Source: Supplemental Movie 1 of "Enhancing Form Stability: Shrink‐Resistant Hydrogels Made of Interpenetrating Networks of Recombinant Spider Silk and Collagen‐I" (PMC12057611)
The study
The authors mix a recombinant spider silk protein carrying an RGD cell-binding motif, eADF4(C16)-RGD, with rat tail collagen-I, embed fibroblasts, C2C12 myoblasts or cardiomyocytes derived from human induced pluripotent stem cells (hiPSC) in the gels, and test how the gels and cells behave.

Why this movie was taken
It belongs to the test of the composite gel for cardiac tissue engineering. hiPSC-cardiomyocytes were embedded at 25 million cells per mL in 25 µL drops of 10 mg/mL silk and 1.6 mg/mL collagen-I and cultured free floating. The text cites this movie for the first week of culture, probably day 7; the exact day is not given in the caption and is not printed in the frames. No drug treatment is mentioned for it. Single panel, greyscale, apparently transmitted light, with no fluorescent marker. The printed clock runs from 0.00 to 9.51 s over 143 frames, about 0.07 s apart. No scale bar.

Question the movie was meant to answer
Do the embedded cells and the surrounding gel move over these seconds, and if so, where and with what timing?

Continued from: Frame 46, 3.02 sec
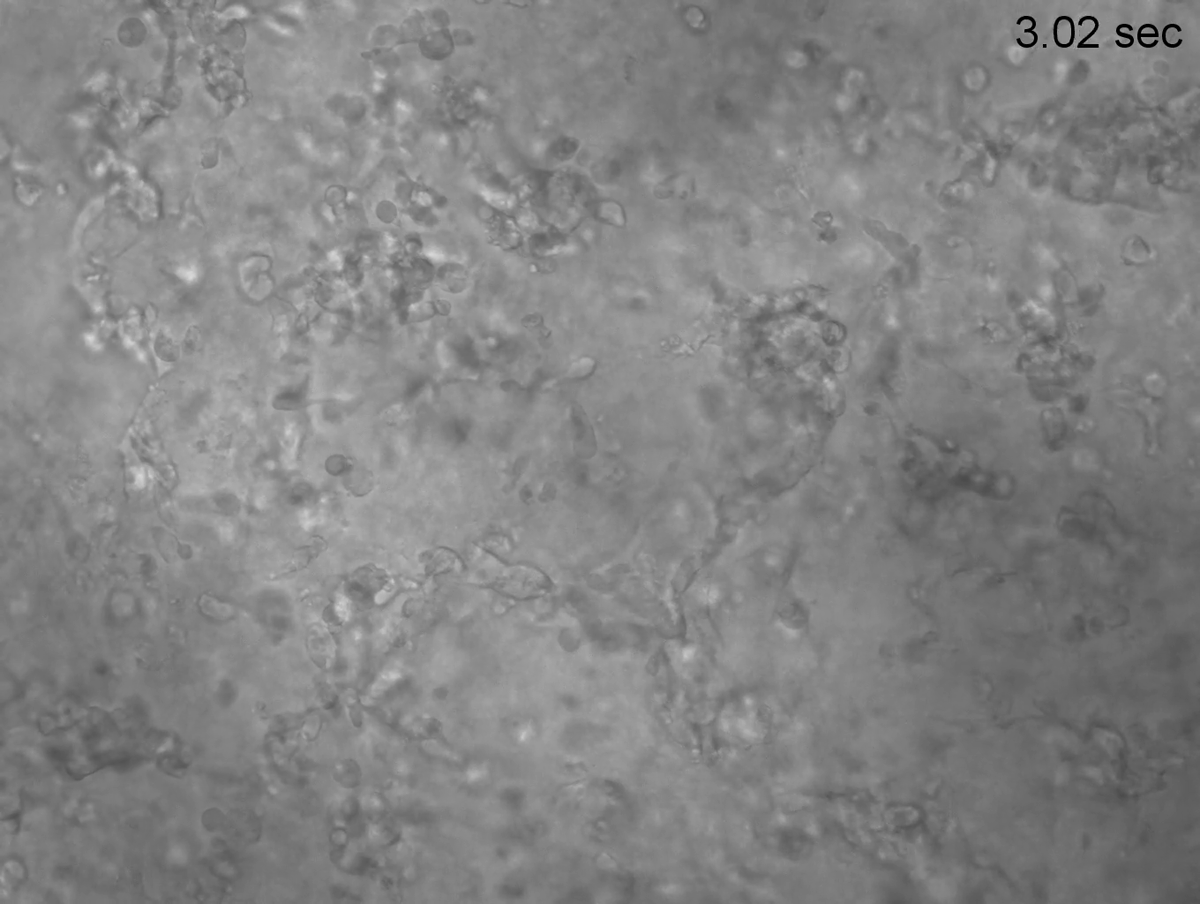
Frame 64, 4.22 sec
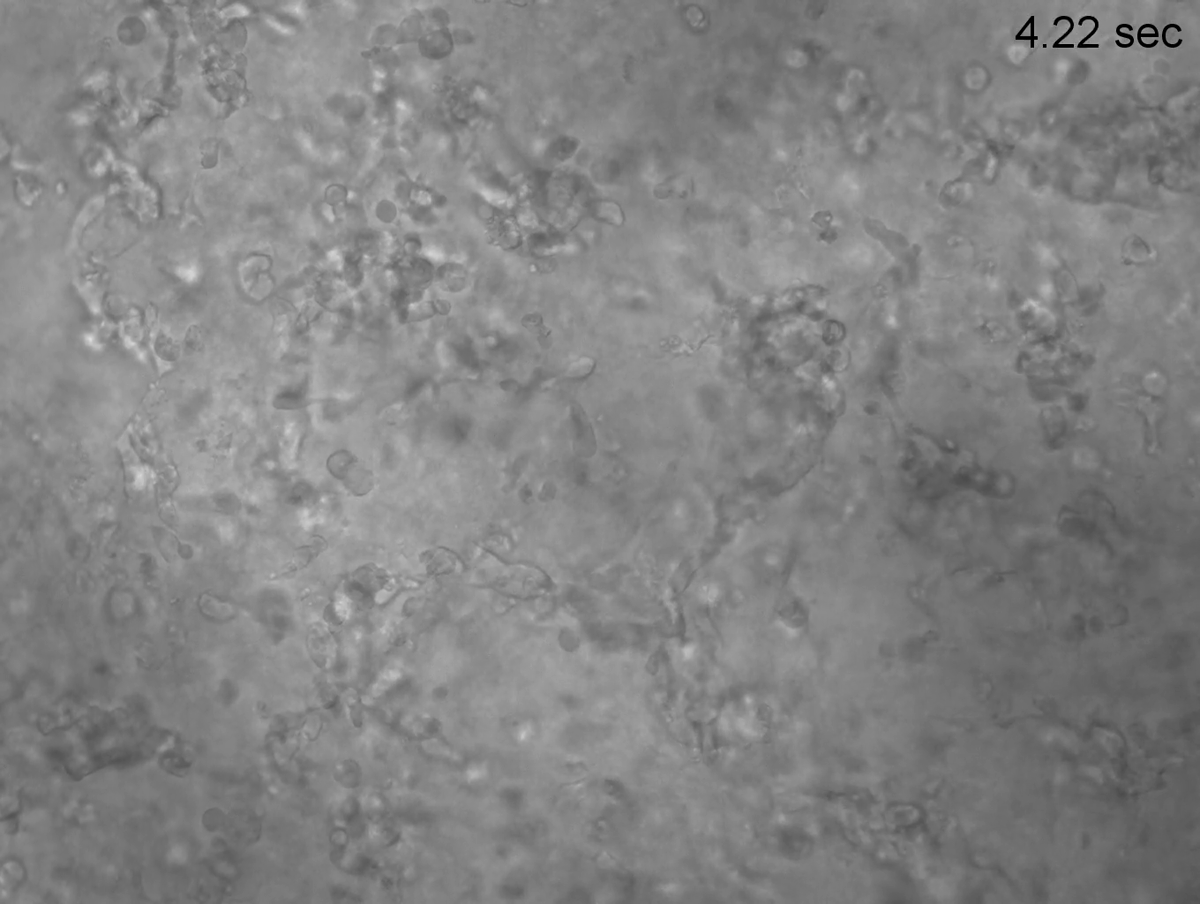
The cells and gel complete a second, slower stage of recoil, rest briefly, and start to move again at the very end. After its pause the tissue resumes its return at about 3.15 s and is fully back by about 3.7 s. The touching pair follows: its upper cell is compact and half-dark at 3.02 s and has a sharply outlined round rim by about 3.4 s. The strand is already at its resting length throughout, so this late stage belongs to the gel as a whole rather than to the strand.

True rest lasts only about 0.4 s, to about 4.15 s. Calcium is then probably low and the silk-collagen network close to its unloaded shape, since the cells return to almost exactly the places they held before the beat.

By 4.22 s the whole field has shifted by about a quarter of a full pull, and the upper cell's rim softens slightly. This is the start of another contraction, about 2.4 s after the last one began near 1.8 s.

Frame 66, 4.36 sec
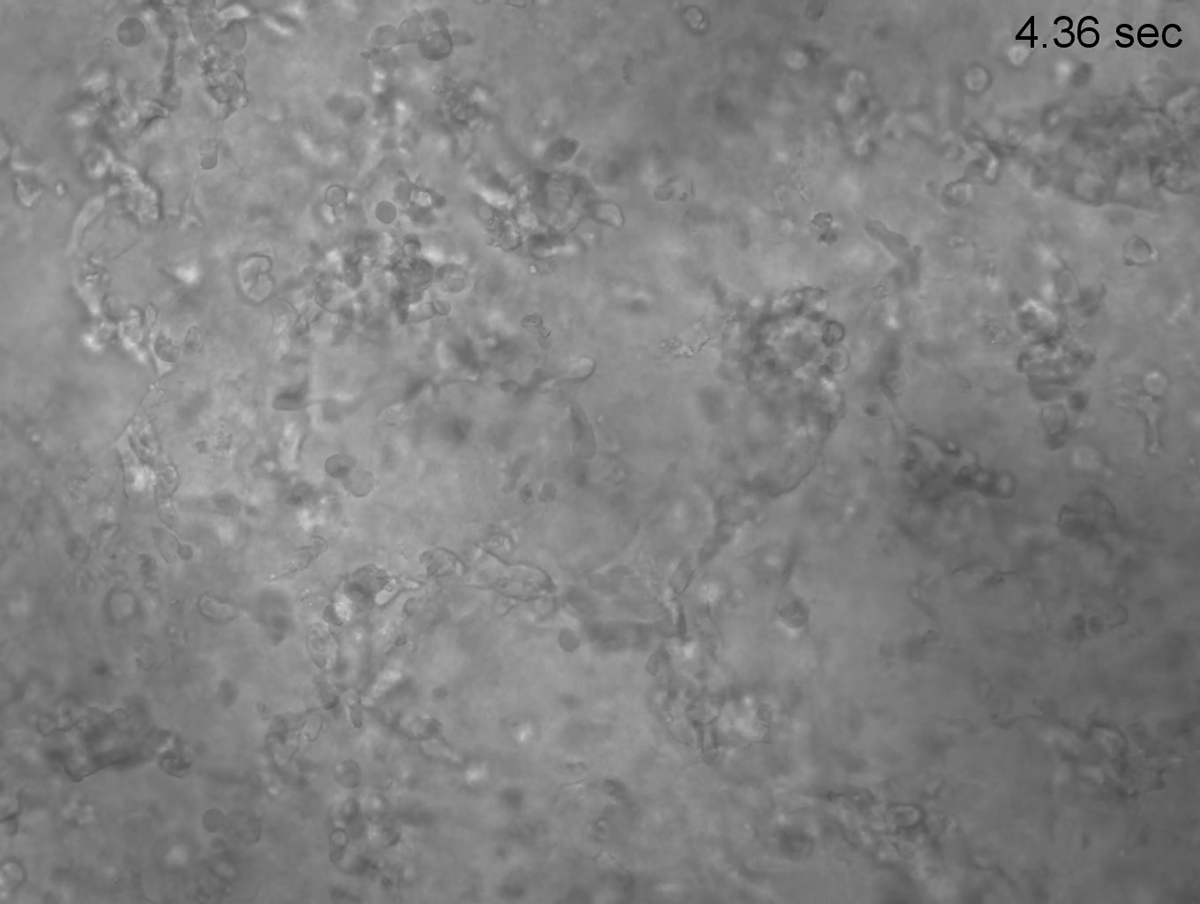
The contraction gathers speed and draws the whole field out of its relaxed position. By 4.36 s the tissue is more than halfway to its usual peak, with far-left clusters moving as far and as early as the average. The round cluster and the upper strand move further, toward the strand's foot, and the strand has shortened by about 1.5%. The touching pair slides along; its upper cell is still round, but its rim is fading and one side has darkened as it moves through depth.

This pull is timed about 2.4 s after the one near 1.85 s, close to the spacing between the earlier recoveries, which strengthens the case for spontaneous beating near 25 per minute. The rise is again faster than the recovery, as expected if calcium release drives quick sarcomere shortening while calcium removal and gel recoil are slower.

Distant parts of the field move together to within about one video frame. That could mean rapid electrical activation or simply mechanical dragging through the gel, which this frame rate cannot separate.

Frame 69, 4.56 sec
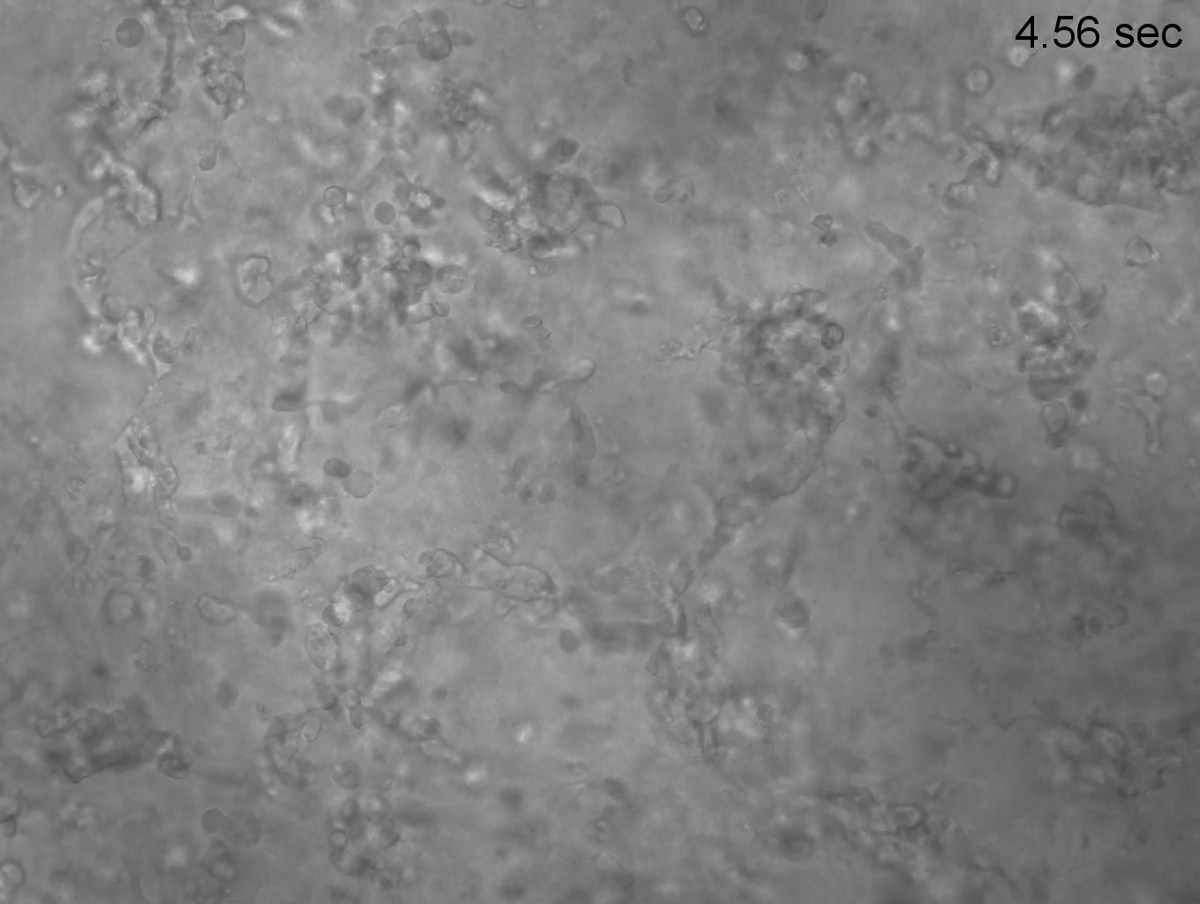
The contraction nears its peak, adding most of its remaining pull over about 0.2 s. By 4.56 s the field is displaced by about a tenth of a rounded cell's width and the round cluster by nearly a fifth, sliding toward the strand's foot. The strand is almost 3% shorter than at rest, while the gap between the round cluster's rim cell and the neck of the strand widens by about 2%. Tissue therefore shortens along the strand and stretches just above it, which neither refocusing nor rigid drift could produce.

In the touching pair, the upper cell shrinks to a compact, half-dark body by about 4.42 s and becomes a darker oval by 4.56 s, while its partner stays clearly outlined.

The same structures follow much the same course as in the previous pull, about 2.4 s earlier. Sarcomeres somewhere in or near the strand are probably close to full shortening, loading the silk-collagen network through adhesions. The strand is now the best visible candidate for a pulling element, although passive squeezing is still possible.

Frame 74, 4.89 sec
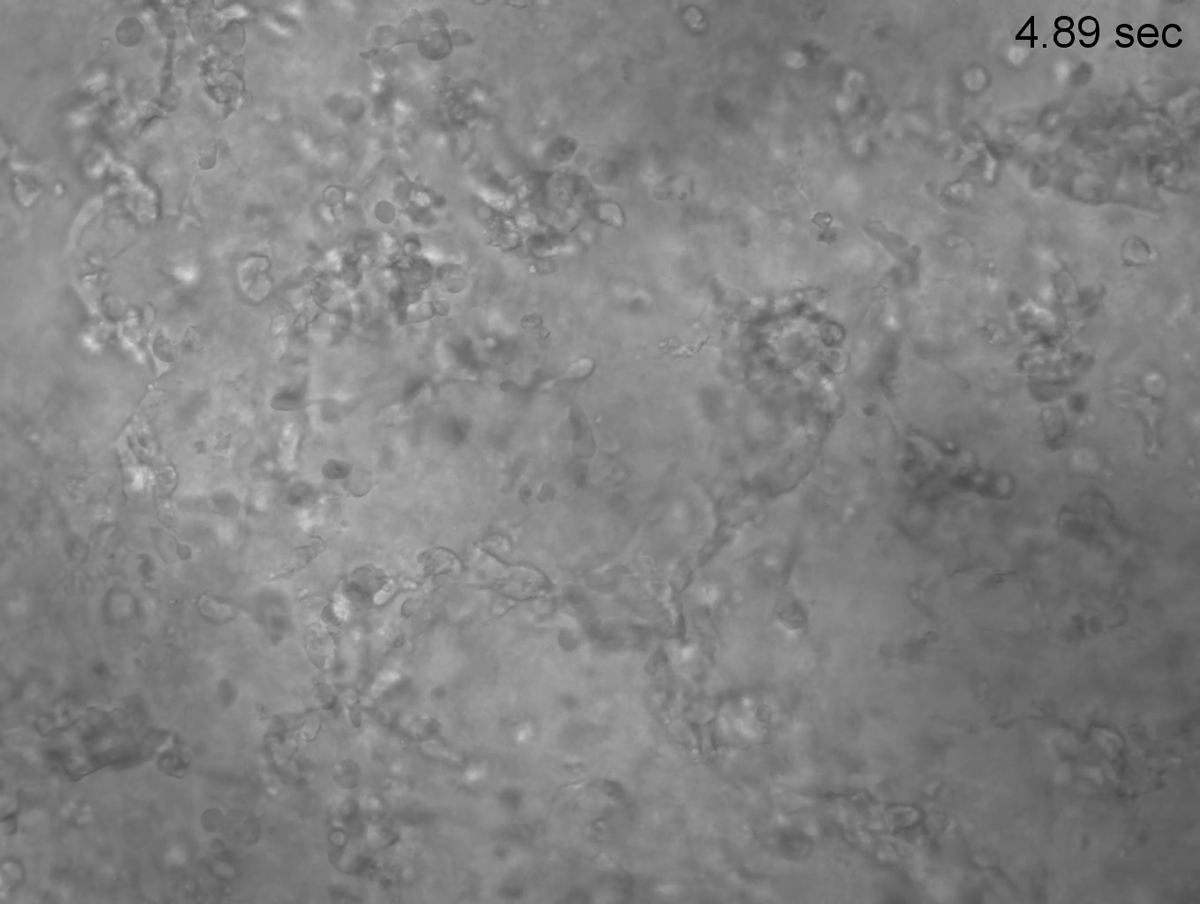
The contraction peaks at about 4.6 s and gives way directly to relaxation, without a hold. By 4.89 s the field has lost about a third of its displacement, and the strand has regained more than half of its lost length. The round cluster slides back away from the strand's foot. The dark clump and the isolated cells on its far side slip back toward the round cluster, which is recoil rather than further inward pull.

The far-left clusters also return, but along a curved path: they are already coming back in the direction they were pulled while still drifting slightly away from the round cluster. The touching pair again lags, its upper cell reaching its darkest, most irregular form between about 4.6 and 4.9 s as the lower one fades.

The lag means that motion through depth outlasts motion in the plane, perhaps because another contracting group or the gel's viscosity sets it. Calcium is probably falling and cross-bridges detaching, as in the previous beat.

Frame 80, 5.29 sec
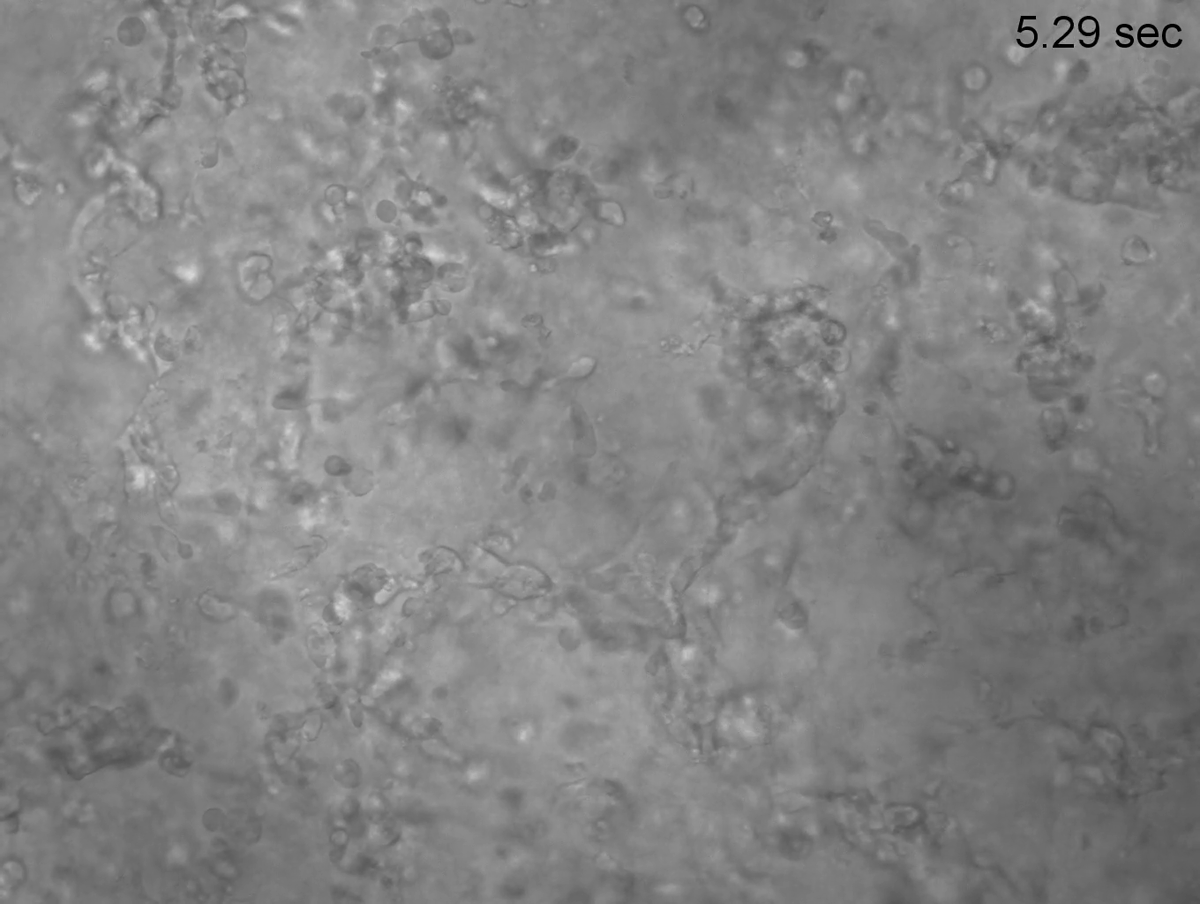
Relaxation, already begun at about 4.65 s, passes from its fast phase into a slow tail. The strand is almost back to its resting length by 5.03 s. The field as a whole is slower: it falls below half of its peak displacement at about 5.0 s and still keeps nearly a third at 5.29 s. The round cluster, dark clump and far-left clusters all recoil together. In the touching pair, the upper cell changes from a dark, irregular body back to a compact, rounder one, resembling its state at 3.02 s, so it still lacks the sharp rim it had in diastole.

Half-recovery comes about 2.5 s after the one near 2.55 s, which supports repeated beating near 25 per minute. The strand recovering before the wider gel suggests that active shortening ends early, and that the remaining return is mostly elastic and viscous recoil of the silk-collagen network, perhaps with slow calcium clearance in other cells. That order would also be expected if the strand were only squeezed by its surroundings, so the force source is still open.

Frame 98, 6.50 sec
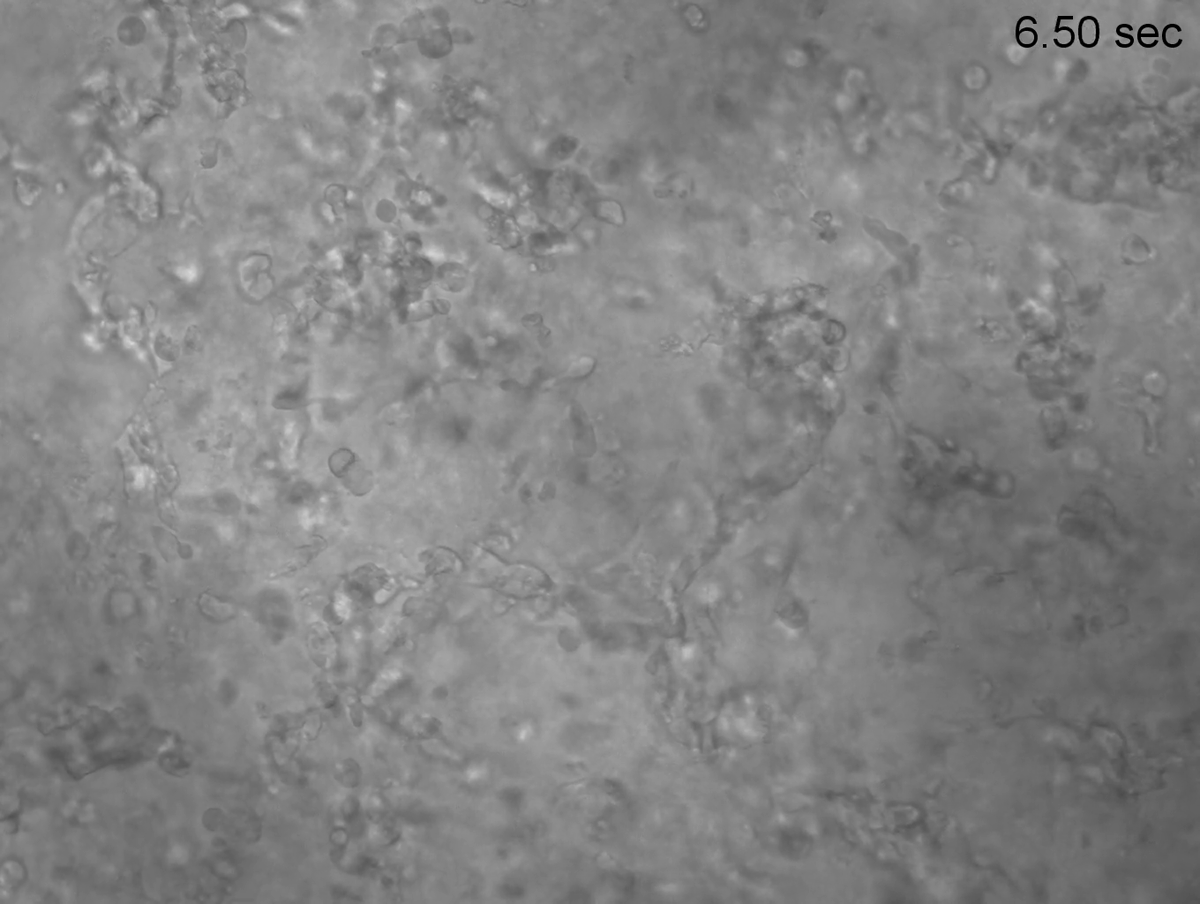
The gel creeps back and comes close to rest, as it would when cardiomyocytes complete relaxation and enter diastole. The remaining displacement falls slowly from about a third of the peak to about a tenth by 6.4 s. In the touching pair, the upper cell expands from a compact dark body to a half-dark round one by about 5.6 s, gains a sharply outlined rim by about 5.9 to 6.1 s, and then barely changes. The strand is already at its resting length.

Recovery to within a fifth of the peak therefore takes about 1.3 s, against about 0.4 s for the pull. Immature hiPSC-cardiomyocytes often clear calcium slowly, and viscous drag in the silk-collagen network probably adds to the delay. The cells return to almost the positions they held in earlier rests, so over these beats the gel recoils largely elastically, without obvious lasting deformation.

At 6.50 s the tissue shows a first slight movement in the direction of the earlier pulls, which may be the onset of the next contraction at the expected 2.3 to 2.4 s spacing.

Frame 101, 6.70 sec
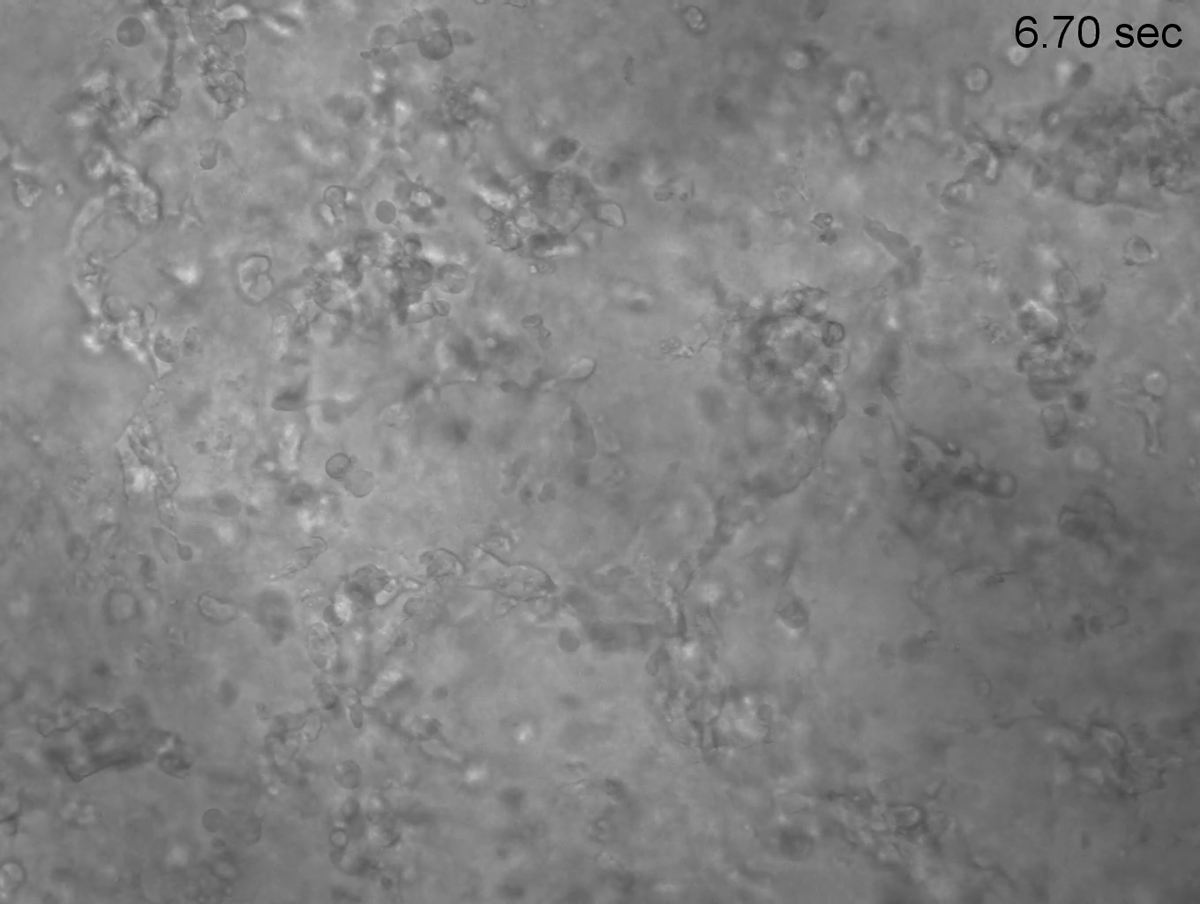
The cardiomyocytes contract again, pulling the gel away from its relaxed position. The first slight movement at 6.50 s grows quickly, and by 6.70 s the field is about two thirds of the way to its usual peak. The strand has shortened by about 2% as its bend slides toward a nearly stationary foot, and the dark clump moves away from the round cluster. Far-left clusters slide as far as the average. The touching pair slides too; its upper cell is still round and rimmed at 6.70 s, slightly darker and smaller, so its change through depth again comes later than the sideways pull.

This is the third pull seen to begin, about 2.3 s after the second, which itself came about 2.4 s after the first. Repeated spontaneous beating near 25 per minute is now well supported, with little variation. Pacemaker-like cells probably trigger each round of calcium release and sarcomere shortening. The strand shortens in step with every pull, so it is a plausible contributor, though passive compression cannot be excluded.

